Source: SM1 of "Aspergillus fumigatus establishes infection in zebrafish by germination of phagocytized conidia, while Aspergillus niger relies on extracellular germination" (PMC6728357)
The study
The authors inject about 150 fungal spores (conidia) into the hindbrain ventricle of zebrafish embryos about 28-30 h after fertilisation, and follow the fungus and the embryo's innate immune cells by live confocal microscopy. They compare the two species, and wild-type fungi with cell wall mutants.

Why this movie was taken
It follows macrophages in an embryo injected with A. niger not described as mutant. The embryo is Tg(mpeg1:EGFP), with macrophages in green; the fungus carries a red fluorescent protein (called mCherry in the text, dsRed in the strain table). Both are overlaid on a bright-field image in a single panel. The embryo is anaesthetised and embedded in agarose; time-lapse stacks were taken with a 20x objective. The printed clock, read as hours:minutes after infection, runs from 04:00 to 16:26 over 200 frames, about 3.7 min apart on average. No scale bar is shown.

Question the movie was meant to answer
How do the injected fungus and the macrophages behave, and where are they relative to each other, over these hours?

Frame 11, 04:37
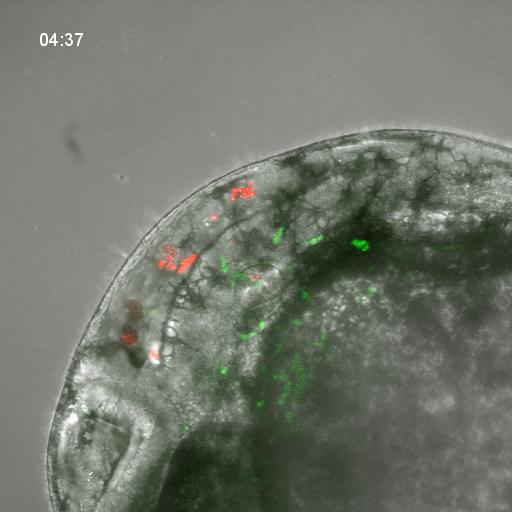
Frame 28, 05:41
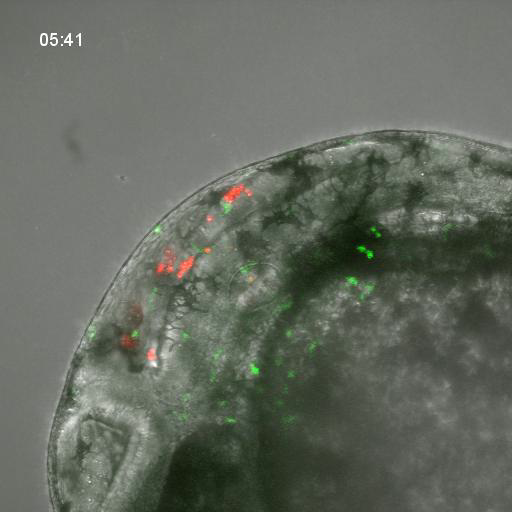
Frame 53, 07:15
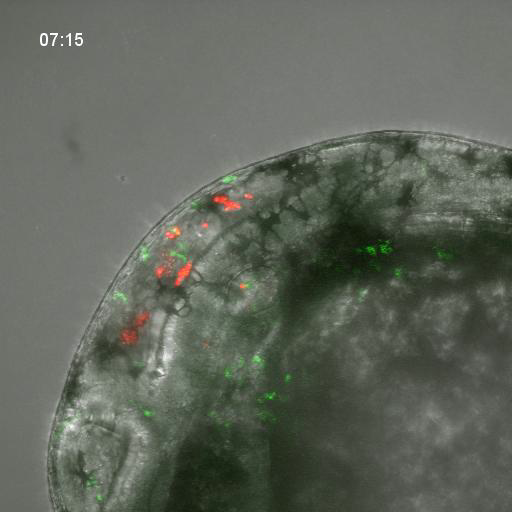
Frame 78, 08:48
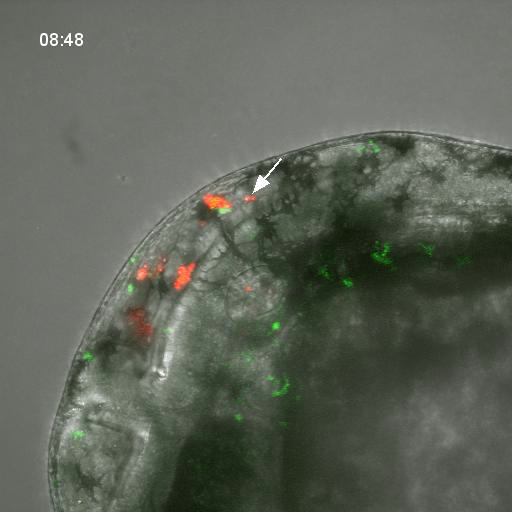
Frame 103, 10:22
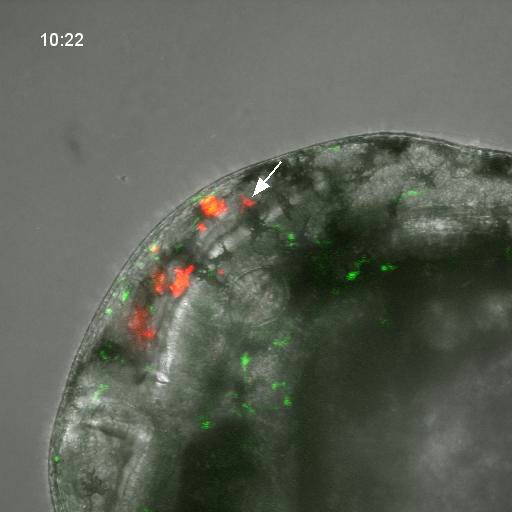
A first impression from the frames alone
Phagocytes carry outlying spores into the infected cavity and between clumps. Seen: one fungal spot leaves the upper edge of the ear after about 05:18 and heads to the middle cluster. The streak-derived packet leaves with an EGFP-positive cell near 06:00 and merges with that cluster by 07:30. A second ear spot passes the same cluster from 09:41 and reaches the skin by 10:22, overlapping EGFP from 09:48. Established: phagocytes move with ingested particles. Inference: transport here runs toward fungal masses, not only away from them, so macrophages drawn to a clump may add spores to it. Uptake itself is not proven in flattened images.

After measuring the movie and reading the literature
Macrophages carry stray spores onto spore clumps
In two live zebrafish embryos a moving immune cell and its Aspergillus niger spores joined an existing spore clump, but only two of eight journeys seen ended on a clump, so no preference for clumps is shown.

The question was whether macrophages carry outlying A. niger spores toward fungal clumps. Uptake cannot be tested in flattened movies, and direction could not be tested with so few journeys.

The three journeys listed by the first reader are real in outline. Between about 05:26 and 05:49 a spot leaves the ear and runs toward the middle cluster. It probably passes it: a like-sized spot with a green tail emerges on the far side and meets the packet from the bright streak. That packet moves with a green cell, touches the left lobe, steps away, circles above and fuses with the right lobe at 07:22. The second ear spot goes out and back, leaves again, passes the cluster and heads for the skin, with insecure identity.

The strongest evidence is the amount of red. The right lobe is flat near 35k for over two hours, gains about 14k in one frame on contact, and keeps it; the packet measured 11-16k, and green rises with it. The packet was green-positive in 8 of 8 samples against 15% for displaced paths. The ear spots were green in only half. The left lobe, touched earlier, later fell from 22-27k to 11-18k, so spores may also have been removed there.

In a second embryo, SM14, a macrophage covers one spore of a small group and joins a clump about 50 px away. The group loses about half its red and the clump gains a similar amount. Later rises without delivery show that red can also change by growth or focus. SM15 gave no clear case. In the one phagocyte-deficient embryo, SM10, no such journey was seen by eye, though automatic linking gave five ambiguous tracks.

So delivery was measured in two events, in two of three wild-type macrophage movies. Preference for clumps is not supported: two of eight journeys noted ended on a clump. Wandering carriers in a cavity full of clumps suffice. Ingestion, attraction and consequence for infection are untested, and an unlabelled neutrophil could carry the small spots.

The source paper states the nearest idea in its supplement: A. fumigatus conidia move about and form clusters, presumably through macrophages. Fig 2 shows few free A. niger spores at 7 h, and Fig 4 shows this movie without these tracks. Other zebrafish work shows mobile phagocytes passing conidia and macrophages clustering round spores. What is left as new is a measured A. niger example, of modest interest.

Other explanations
(a) Passive drift, flow or tissue movement: single spots step up to 25 px per frame while neighbours stay put; SM10 agrees; about 3%. 
(b) Chance overlap in projection: unlikely for the packet (100% vs 15% green) and SM14 (paired loss and gain), about 4%; about 20% for the ear spots. 
(c) Right-lobe brightening by focus or growth: a one-frame +14k step at contact does not fit; about 3%. The left lobe's later fall shows that focus or removal does act nearby. 
(d) An unlabelled neutrophil carries the small spots when green is absent: cannot be excluded; about 20% for spots, low for the packet. 
(e) Loaded macrophages wander without attraction in a cavity full of clumps: fits 2 of 8 journeys ending on clumps; about 85%, against 15% for directed delivery.

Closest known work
Nearest: PMC6728357 (source; opened): states the same idea for A. fumigatus in SM4/SM9, with unlabelled macrophages and no amount measured. New here: two A. niger events with the labelled carrier seen and the fluorescence gain measured. 
PMC6746390 (opened, passages): A. fumigatus and T. marneffei conidia pass from neutrophils to macrophages in zebrafish, with mobile carriers; calls this dissemination. Differs: cell-to-cell transfer, not adding to a clump. 
PMC6091969 (opened, passages): macrophages form dense clusters around A. fumigatus spores. Differs: I found no carrying to a cluster in the passages read. 
PMC5874920 (opened, passages): phagocyte clusters around Mucor spores. Differs likewise. 
PMC10863406, PMC6010348: abstracts only.

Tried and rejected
Automatic linking: in SM10 it gave 5 of 14 tracks with range over 15 px and in SM15 4 of 8; by eye these look like merging and splitting clump parts plus slow drift, so the control rests on eye inspection. In SM14 it gave 0 of 4 and missed the delivery, so its counts are not evidence either way. Heading statistics: too few journeys. A clump-to-clump gain in SM14 frames 17-19 was dropped because boxes overlap the moving clump and a pigment cell covers the donor. The second spot's doubling was not read as pick-up: the right lobe shows no matching loss (64.1k frame 94, 67.8k frame 100). Distances stay in pixels because scale bars in Figs 2 and 4 seem to imply different fields of view.

